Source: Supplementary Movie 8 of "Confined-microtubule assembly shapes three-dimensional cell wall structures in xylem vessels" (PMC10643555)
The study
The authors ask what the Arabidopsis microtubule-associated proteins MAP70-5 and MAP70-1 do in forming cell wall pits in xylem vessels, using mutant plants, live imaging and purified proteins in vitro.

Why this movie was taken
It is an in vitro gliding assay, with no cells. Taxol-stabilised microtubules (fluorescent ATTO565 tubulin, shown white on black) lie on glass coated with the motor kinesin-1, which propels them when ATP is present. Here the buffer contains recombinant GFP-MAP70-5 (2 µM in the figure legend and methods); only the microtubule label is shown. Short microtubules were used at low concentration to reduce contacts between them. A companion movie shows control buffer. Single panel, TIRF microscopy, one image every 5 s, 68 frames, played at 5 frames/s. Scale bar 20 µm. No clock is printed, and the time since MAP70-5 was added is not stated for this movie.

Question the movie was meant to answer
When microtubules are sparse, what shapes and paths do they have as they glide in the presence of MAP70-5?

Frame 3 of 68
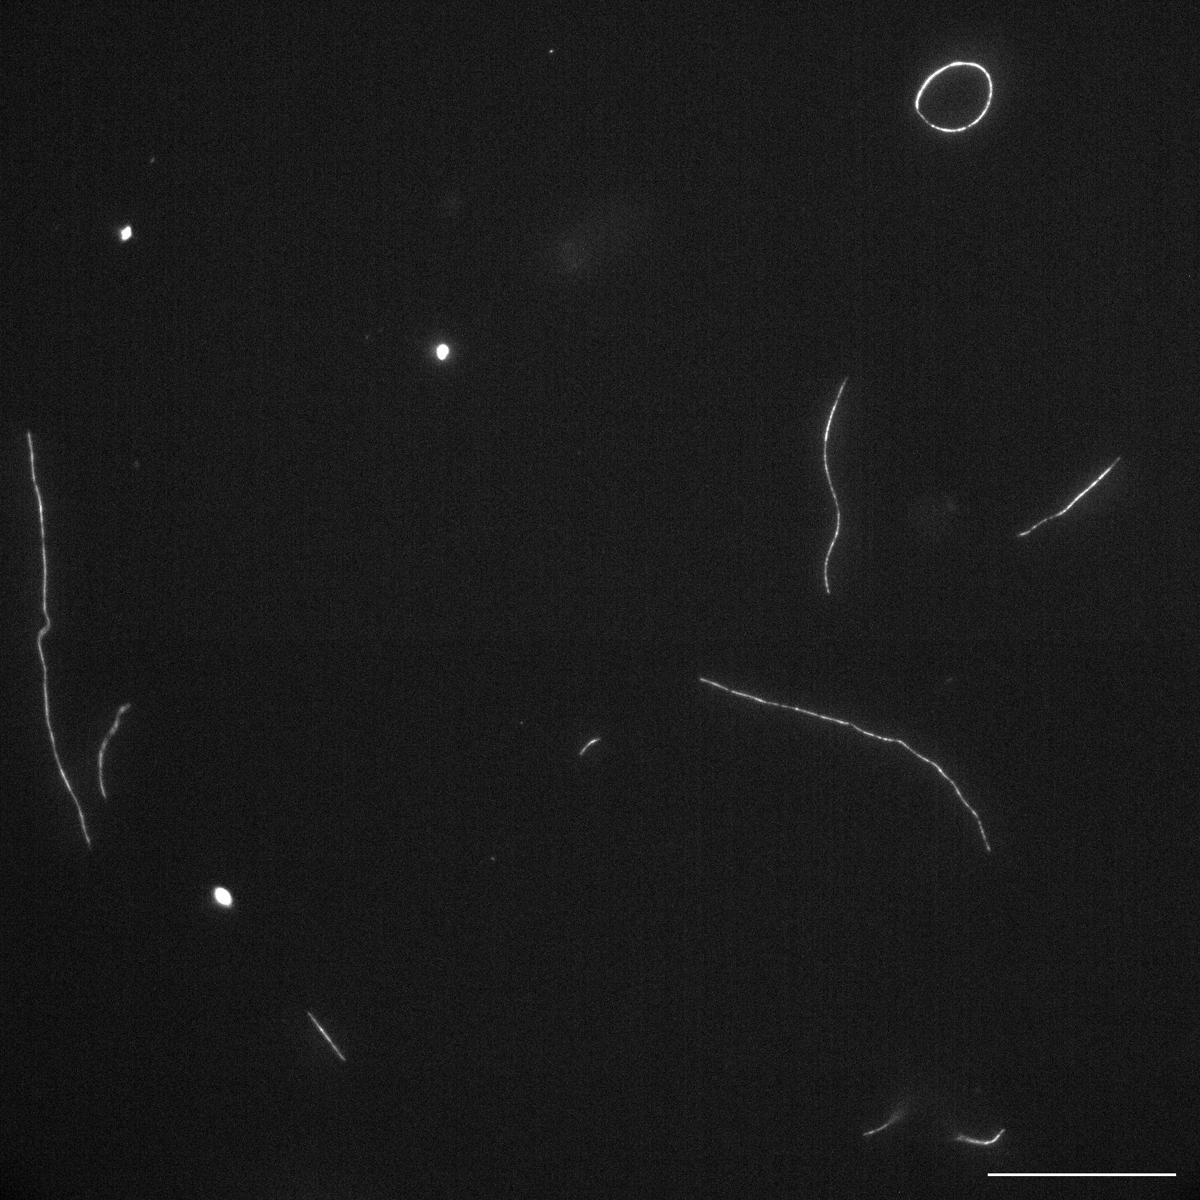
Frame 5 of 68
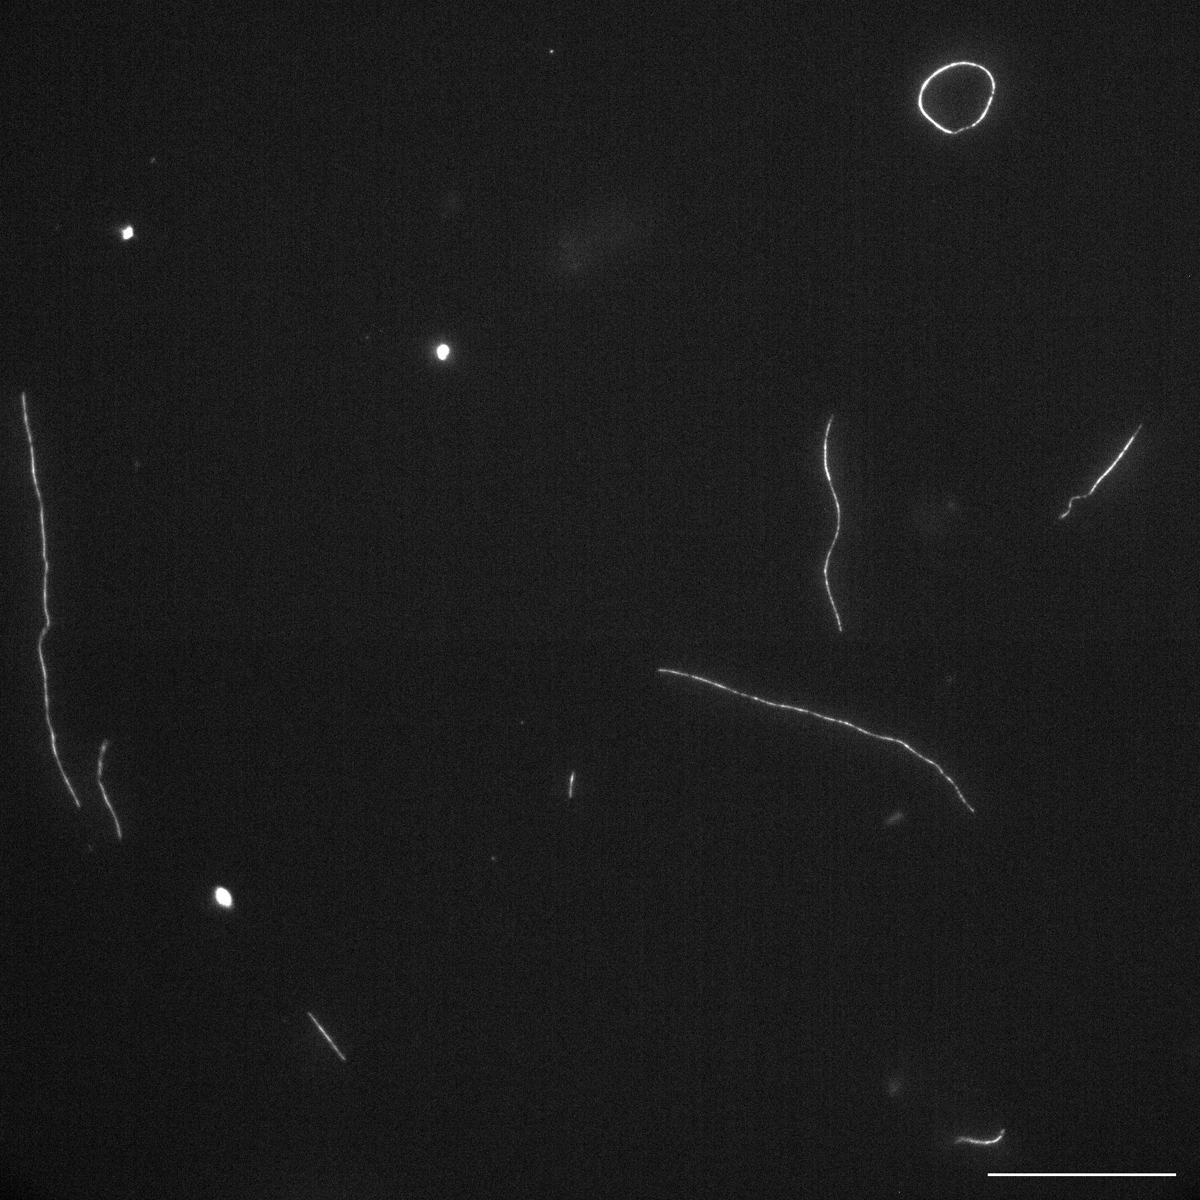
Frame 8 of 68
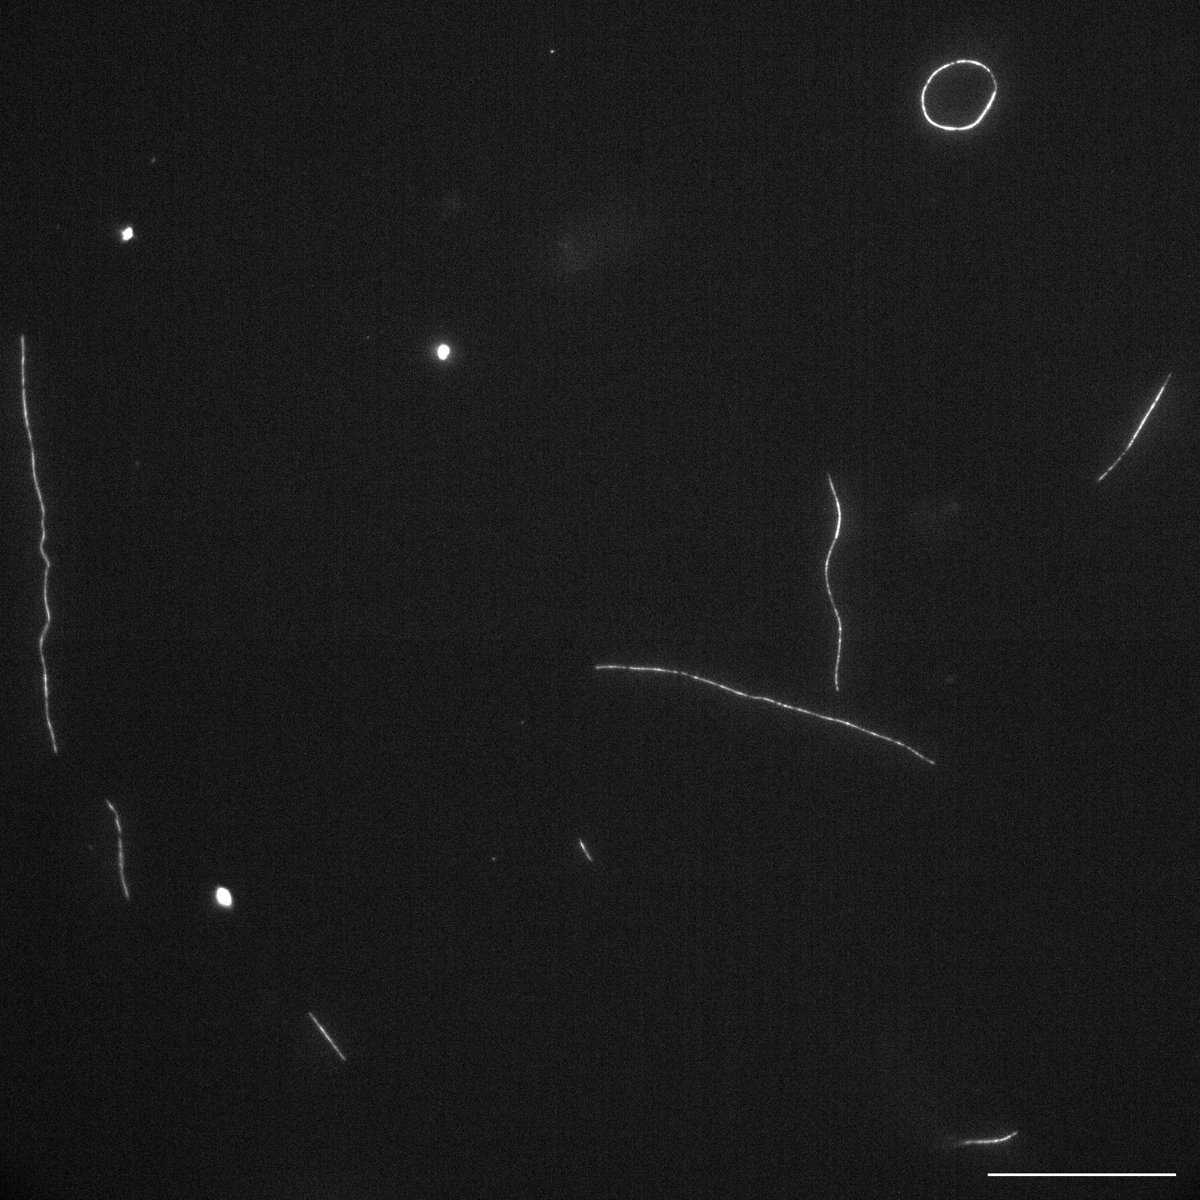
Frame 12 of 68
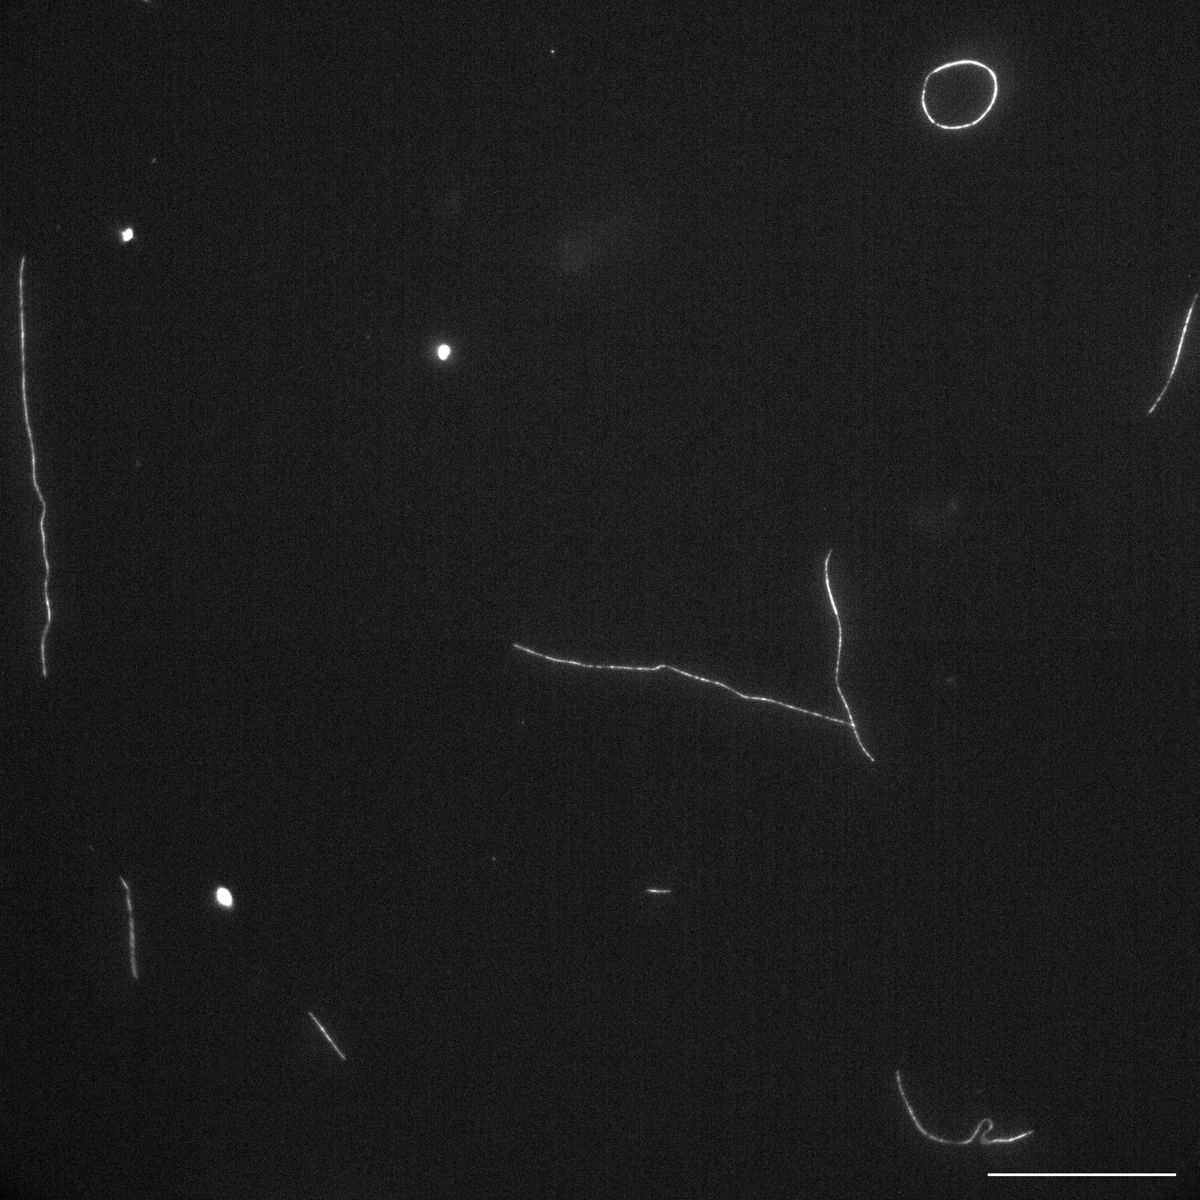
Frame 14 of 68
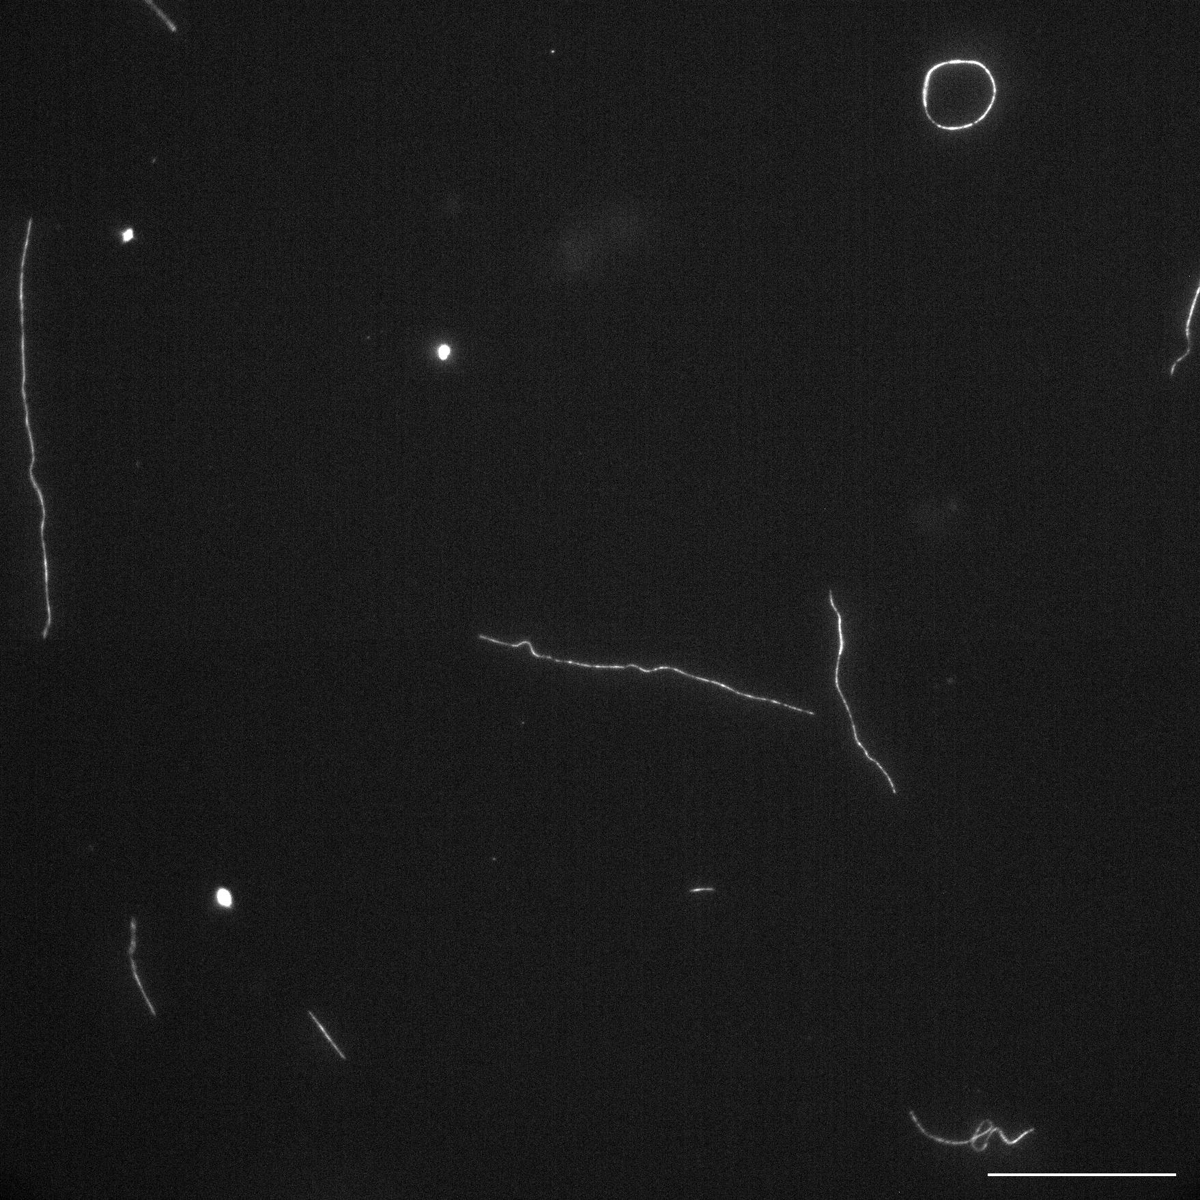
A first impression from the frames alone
A 2.5 µm microtubule alternates between left and right arcs of similar radius, including one full circle, with no contact. Seen: it turns about half a circle anticlockwise (frames 3-12), runs briefly straight, arcs clockwise (about 17-25), turns about 370° anticlockwise on a radius near 6.5 µm (about 25-47), then turns clockwise and anticlockwise again. Radius stays near 6-8 µm while the sign flips. The body is far shorter than the roughly 40 µm loop, so no motor-held track can store the turn; either the filament or its tip carries a curvature memory of tens of seconds. Inference: the filament may have a preferred bend of fairly fixed size that flips by rolling 180°, giving two curvature states instead of a continuous random walk. Independent tip swings should give a curvature distribution centred on zero. Control short filaments also arc, by up to about 180°, so MAP70-5 as the cause is unproven.

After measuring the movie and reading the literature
Tiny gliding microtubule switches between left and right arcs
One very short (about 2.5 µm) microtubule gliding on kinesin with the plant protein MAP70-5 follows left or right arcs of similar tightness and switches abruptly between them, but this is one filament only, and neither the cause nor MAP70-5's part in it has been tested.

The decisive tests are missing: the movies hold no set of short filaments matched for length and speed with and without MAP70-5, and nothing reports rolling. What follows concerns one filament.

In a gliding assay, kinesin motors on glass push microtubules, and a filament's path is set by where its leading tip meets the next motor. If each tip swing were independent, turning should have no lasting sign. The first reader picked out the shortest filament in the MAP70-5 movie because it appeared to arc left, then right, with similar radius.

The pixels bear this out. The filament, about 2.5 µm long, can be followed through all 68 frames at 0.41 µm/s, its axis along its path, with no contact in the close-ups viewed. It makes arcs of alternating sign with radii of 5-8.5 µm, including a 360° turn over frames 25-47. Signed curvature has two peaks, near -0.13 and +0.13 per µm; 8 of 63 values are near zero. In the long loop curvature is flat to about measurement error. Memory lasts about 12 µm of path, near five body lengths, so the motor-bound track cannot hold it. Simulated continuous noise with the fitted memory rarely looks like this (P about 0.003 or less), but with longer memory rejection is marginal (0.03-0.08), kurtosis alone is not decisive, and the filament was chosen because it looked striking.

The rolling explanation is weaker. A bend fixed in a 14-protofilament GDP-taxol lattice should reverse every 3 µm, since such filaments turn once in about 6 µm on kinesin-1. Arcs here last up to 46 µm and are irregular. Occasional rolling of a filament without supertwist, or a lattice switch, is possible but unseen. One sharp turn, after a pause at frames 52-54, looks like pinning.

Is it MAP70-5? Untested. Clear switching is seen in 1 of about 8 filaments here and in none of the 9 control tracks; the two control filaments of similar length run straight, but at less than half the speed. Two control filaments arc one way through about 180°, so lasting curvature is not special to MAP70-5.

The paper plots trajectory persistence length (Fig. 6g), and this path is faintly visible in Fig. 6f. I found no signed-curvature analysis. After a referee raised stabilised curvature and spinning, the authors conceded that MAP70-5 might stabilise a curve and not soften the filament. Persistent curvature and circling are, from memory, known. The observation is real; its meaning is a lead for a matched experiment.

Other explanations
1. Ordinary correlated tip fluctuation, a continuous curvature walk with long memory in a short soft filament (about 38%). For: known framework in which path bending reflects the free tip (PMC8866476); P rises to 0.03-0.08 at AR 0.95; kurtosis P 0.045-0.083; post-hoc choice of 1 of about 8 filaments; lasting one-way turning also in control. Against: few near-zero values and a flat plateau.
2. Few-motor mechanics: sparse motors, pivoting, or an off-axis motor or aggregate steering a short filament (about 14%). For: the pause and sharp reorientation at frames 52-55. Against: elsewhere the body axis follows the path and speed is steady; no aggregate seen on it. Motor spacing was not measured.
3. Regular supertwist rolling of a bent filament (about 2%). Against: arcs irregular and far longer than half a 6 µm pitch.
4. Drift, tracking error or contact (about 1%). Against: fixed spots stay put, position and orientation measures agree (r 0.91), no contact in the frames viewed.

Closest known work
Nearest result is the source itself, PMC10643555 (opened: text passages, Fig. 6, review file): same data, trajectory persistence length only, stabilised curvature and spinning named as untested options. Left as new: the signed-curvature description of one filament.
PMC8866476 (opened, passages): nearest independent paper; path bending of gliding microtubules from the fluctuating free tip; no two-sign curvature in the passages read.
PMC4569553 (opened, passages): kinesin-1 gliding microtubules roll with the lattice supertwist, about 8.4 µm for GMPCPP and about 6 µm for GDP-taxol 14-protofilament; tests the rolling idea, no path curvature in the passages read.
PMC10505170 (opened, passages): taxol microtubules of segmented isotypes glide along sinusoidal paths because segments run at different speeds; alternating bends, but in segmented filaments.
PMC8287809 (opened, passages): rigidity alters gliding trajectories and collective patterns; no single-filament switching in the passages read.
From memory only, not found by search: circling taxol microtubules (Amos and Amos 1991), bistable or hysteretic lattice models for microtubules running in circles (Ziebert and colleagues 2015), curvature memory of single gliding microtubules on dynein (Sumino 2012). Leads, but they make persistent curvature and circling a known kind.

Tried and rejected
A generic tracker gave 11 track pieces in Movie 8 and 9 in Movie 7; some pieces look like the same filament, and some control tracks contain spurious heading jumps after stopping or merging, so medians were preferred. Regular supertwist rolling was rejected on arc length. Three Gaussians were not better than two. Central kurtosis did not clearly separate the filament from Gaussian noise. A body-bend lead or lag was tested: the peak is at zero lag, so it cannot tell intrinsic bend from track-following. Dense Movies 5 and 6 were not tracked because filaments cross constantly.

